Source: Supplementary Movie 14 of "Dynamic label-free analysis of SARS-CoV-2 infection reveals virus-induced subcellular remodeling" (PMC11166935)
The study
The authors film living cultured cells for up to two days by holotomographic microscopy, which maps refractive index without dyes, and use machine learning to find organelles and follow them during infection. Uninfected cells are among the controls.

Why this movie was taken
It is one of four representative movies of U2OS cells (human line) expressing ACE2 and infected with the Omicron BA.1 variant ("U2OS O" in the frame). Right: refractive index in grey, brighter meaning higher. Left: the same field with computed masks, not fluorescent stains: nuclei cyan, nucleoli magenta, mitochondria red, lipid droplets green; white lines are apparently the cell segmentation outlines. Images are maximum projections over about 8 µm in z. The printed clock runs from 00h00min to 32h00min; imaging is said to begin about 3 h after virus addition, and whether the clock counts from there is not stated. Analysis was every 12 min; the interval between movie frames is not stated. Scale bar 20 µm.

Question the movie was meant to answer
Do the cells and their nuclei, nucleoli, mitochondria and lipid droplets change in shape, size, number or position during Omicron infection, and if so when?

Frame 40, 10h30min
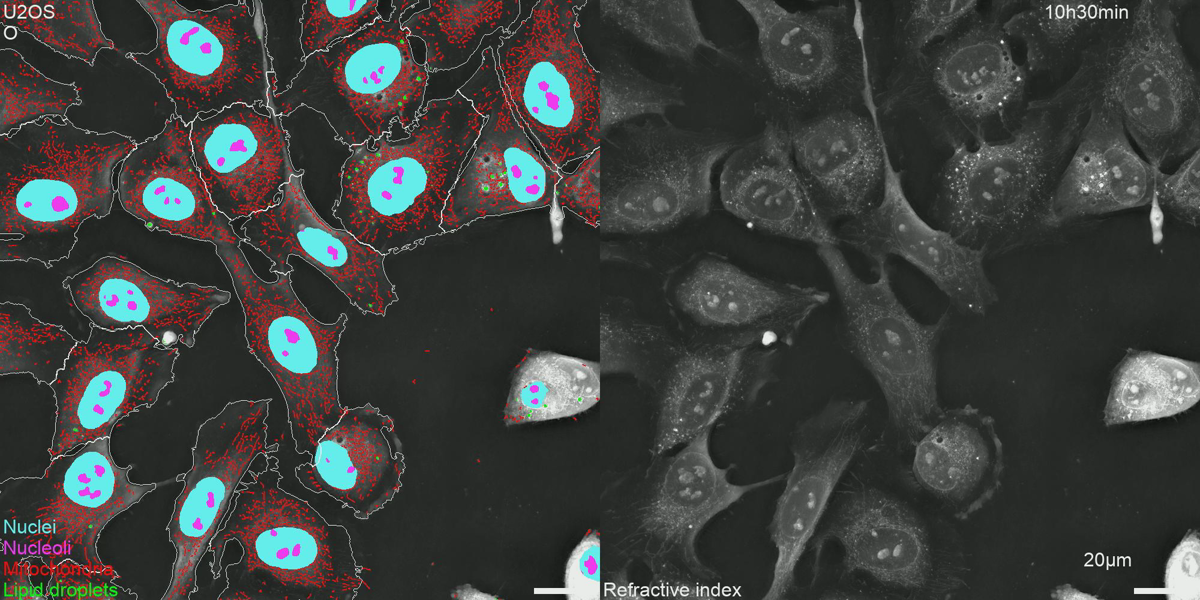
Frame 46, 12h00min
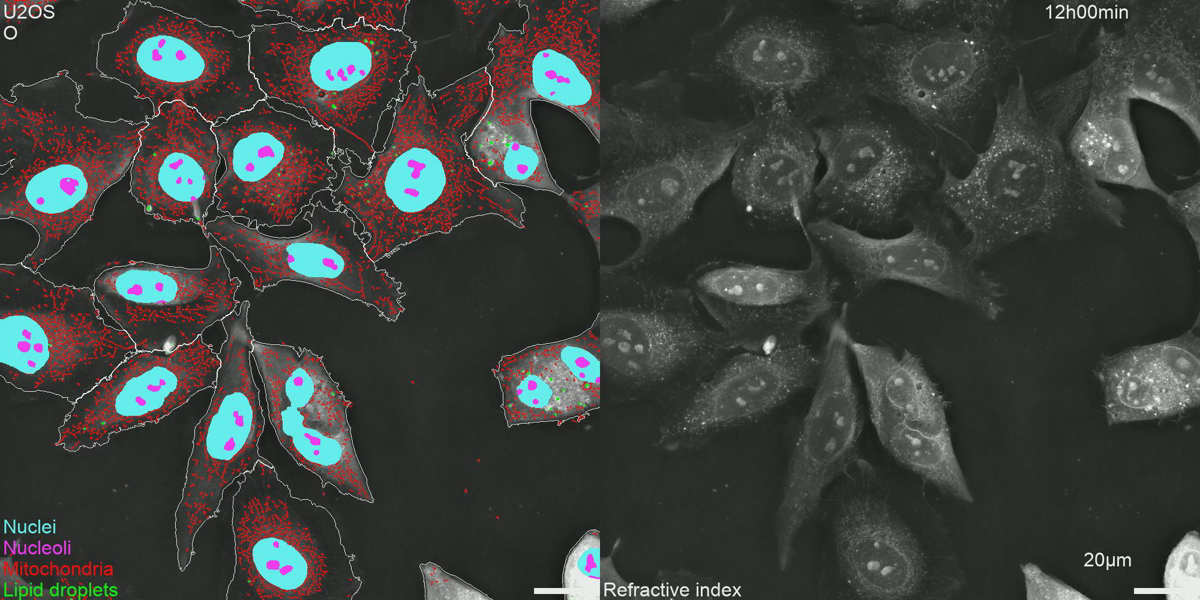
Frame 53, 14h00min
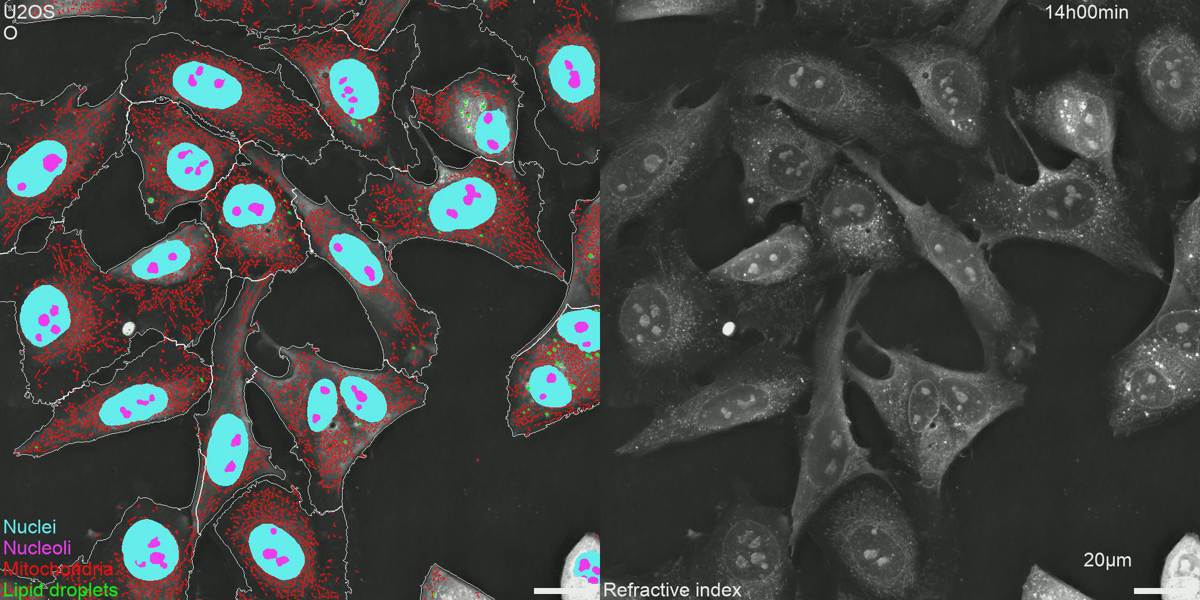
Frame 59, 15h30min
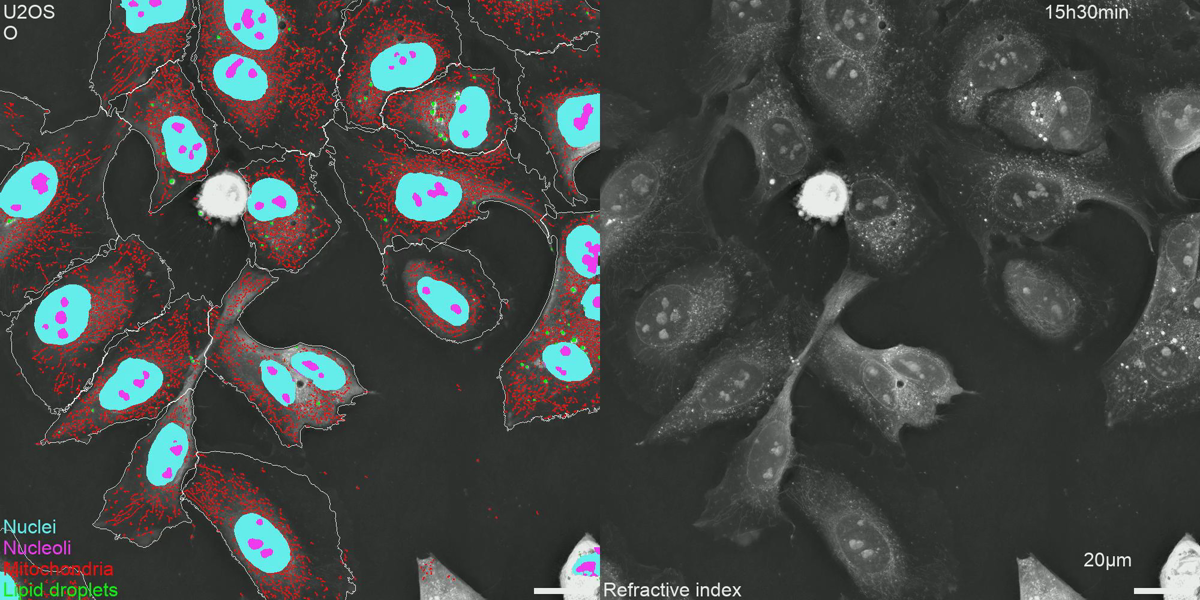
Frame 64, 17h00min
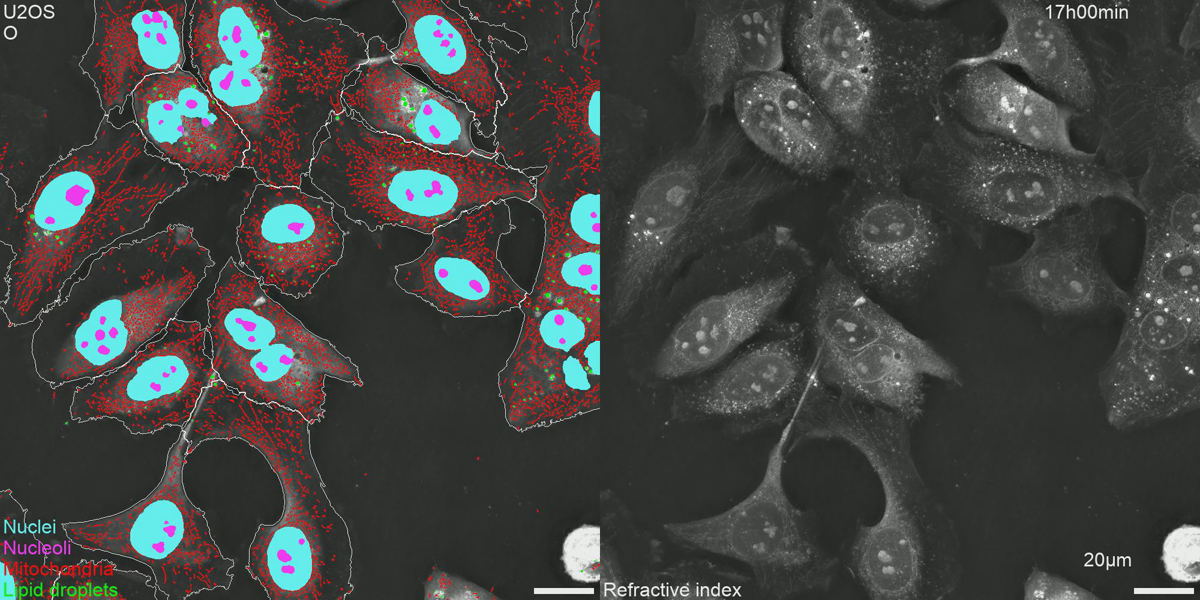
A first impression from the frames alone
One partner often contracts into a thick, dense body just before it is absorbed. Four candidate fusions share a sequence. One partner is compact or thick first: the disc at 10h30, the sphere at 15h30, the droplet-rich cell contracted by 18h30, and the small notch cell, thick through 29h30. Within about 30-60 min its boundary is lost and two nuclei share one outline; in the later cases its dense cytoplasm also visibly thins. Inference: rounding may promote fusion by exposing excess membrane or concentrating spike and ACE2, or a tension difference may push the thick cell's cytoplasm into the flat one. The flat upper pair at 15h00 and the late migrating cell did not show it, so it is not obligatory. Many cells also round for division or migration without fusing.

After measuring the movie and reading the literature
Rounding before cell fusion: seen, not a rule
In this movie 2 of 8 measured fusions involve a cell that becomes strikingly thick and then appears to empty into its neighbour within half an hour; whether thickening helps fusion was not tested.

The decisive test, contacting pairs that fuse against contacting pairs that do not, scored blind, was not run, nor was mixing shown with a dye. What follows is description.

The claim is that one partner often contracts into a thick dense body just before fusion. I measured the named cells against other cells of the same frame. Real sampling is 30 min.

In 2 of 8 measured fusions a partner became very thick. The sphere rose from 1.6 to 4.6 times the typical cell within an hour; at 16h30 its neighbour held two nuclei at ordinary brightness. The notch cell climbed over about 5 h to 3.6 times, then fell to 1.2 in one interval as its nucleus joined the cluster. The other two named cases are weak: the droplet-rich cell had been as thick on and off for 10 h, and the disc was only 1.3-1.5 times, brighter earlier as a migrating crescent, and did not thin afterwards.

With a loose threshold (1.5 times, last two images) the count is 5 of 8, above the roughly 2 expected from the base rate; at 1.8 times it is 3 of 8 against about 1. This supports the reader. But half of these events were picked because they looked thick; in the other four it is 1 and 0. Three fusions had no thick partner measured. The question is open.

Other movies are mixed. In 1 of 2 other Omicron movies, Movie 13, one ball touches a syncytium and empties into it within about 1.5 h, but it is round in sampled images for 8.5 h before. In Movie 15 at least two thick cells stay beside a syncytium for hours without evident fusion, while flat neighbours fuse. Syncytin-1 daughters flatten before or as they join. Uninfected cells also form thick bodies, somewhat fewer, without evident syncytia.

My preferred account is that thickness is incidental and makes fusion conspicuous when volume redistributes; squeezing by the syncytium may suit the notch cell. Promotion by contraction is neither shown nor excluded.

The source passages and Fig. 7 do not mention partner shape before fusion; Figs 1-6 and the supplementary PDF were not viewed. The source is the only paper opened; the rest were abstracts. Low score: two real cells, no rule, cause untested.

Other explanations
A. Rounding or contraction promotes fusion (about 17%). For: the excess counts above; 2 extreme cases in Movie 14, 1 in Movie 13. Against: 1 of 4 events not chosen by the reader reaches 1.5x; long thick periods without fusion; no matched control.
B. The syncytium squeezes a non-fused cell into a thick body, fusion follows late (about 13%). For: notch cell, 1 of 8; similar bright trapped cells in Movie 15. Against: does not explain the free sphere.
C. Mitotic, stressed or dying rounding (about 7%). For: mitotic balls with daughters are common. Against: the sphere shows two nucleoli at 15h00 and adds one nucleus, arguing against a completed division; failed mitosis or blebbing stress stays possible.
D. No fusion, only overlap, focus or display (about 3% for sphere and notch cell). Against: nucleus joins, outline goes, in-frame normalisation.
Different events may have different causes; percentages are judgement.

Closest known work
Nearest paper opened: PMC11166935, the source: same movies and syncytia; partner thickness before fusion is not in the parts I read. What is left as new is only the description of 2 thick-to-thin events in Movie 14 and 1 in Movie 13.
Not opened, search abstracts only, so leads: PMC8104966 (spike/ACE2 synapse-like contacts start fusion) and PMC10507024 (ACE2 clustering at contacts, 4D imaging): local contact, not whole-cell contraction. PMC7613732 (transient tension lowering before C2C12 fusion): mechanical precondition, other system. PMC8523994 (bleb-based myoblast migration and fusion). PMC8302681 (membrane area falls after VSV-G fusion): after, not before. Four searches found no exact match; limited.

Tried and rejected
Cell segmentation from outlines failed. A thick-body count returned nothing and was rerun smaller; the lower threshold mixes touching cells and droplets, so only the higher one is used. Base rates from nuclear masks miss rounded cells. Positions and fusion times were set by eye, not blind. My first reading, that moderate thickness is no more common than chance, was too strong: counts exceed chance (5 of 8) but on a set half chosen for thickness. At least two further fusions in this movie (two large syncytia merging about 20h-21h; the bottom two-nucleus cell joining about 23h) were seen but not measured.

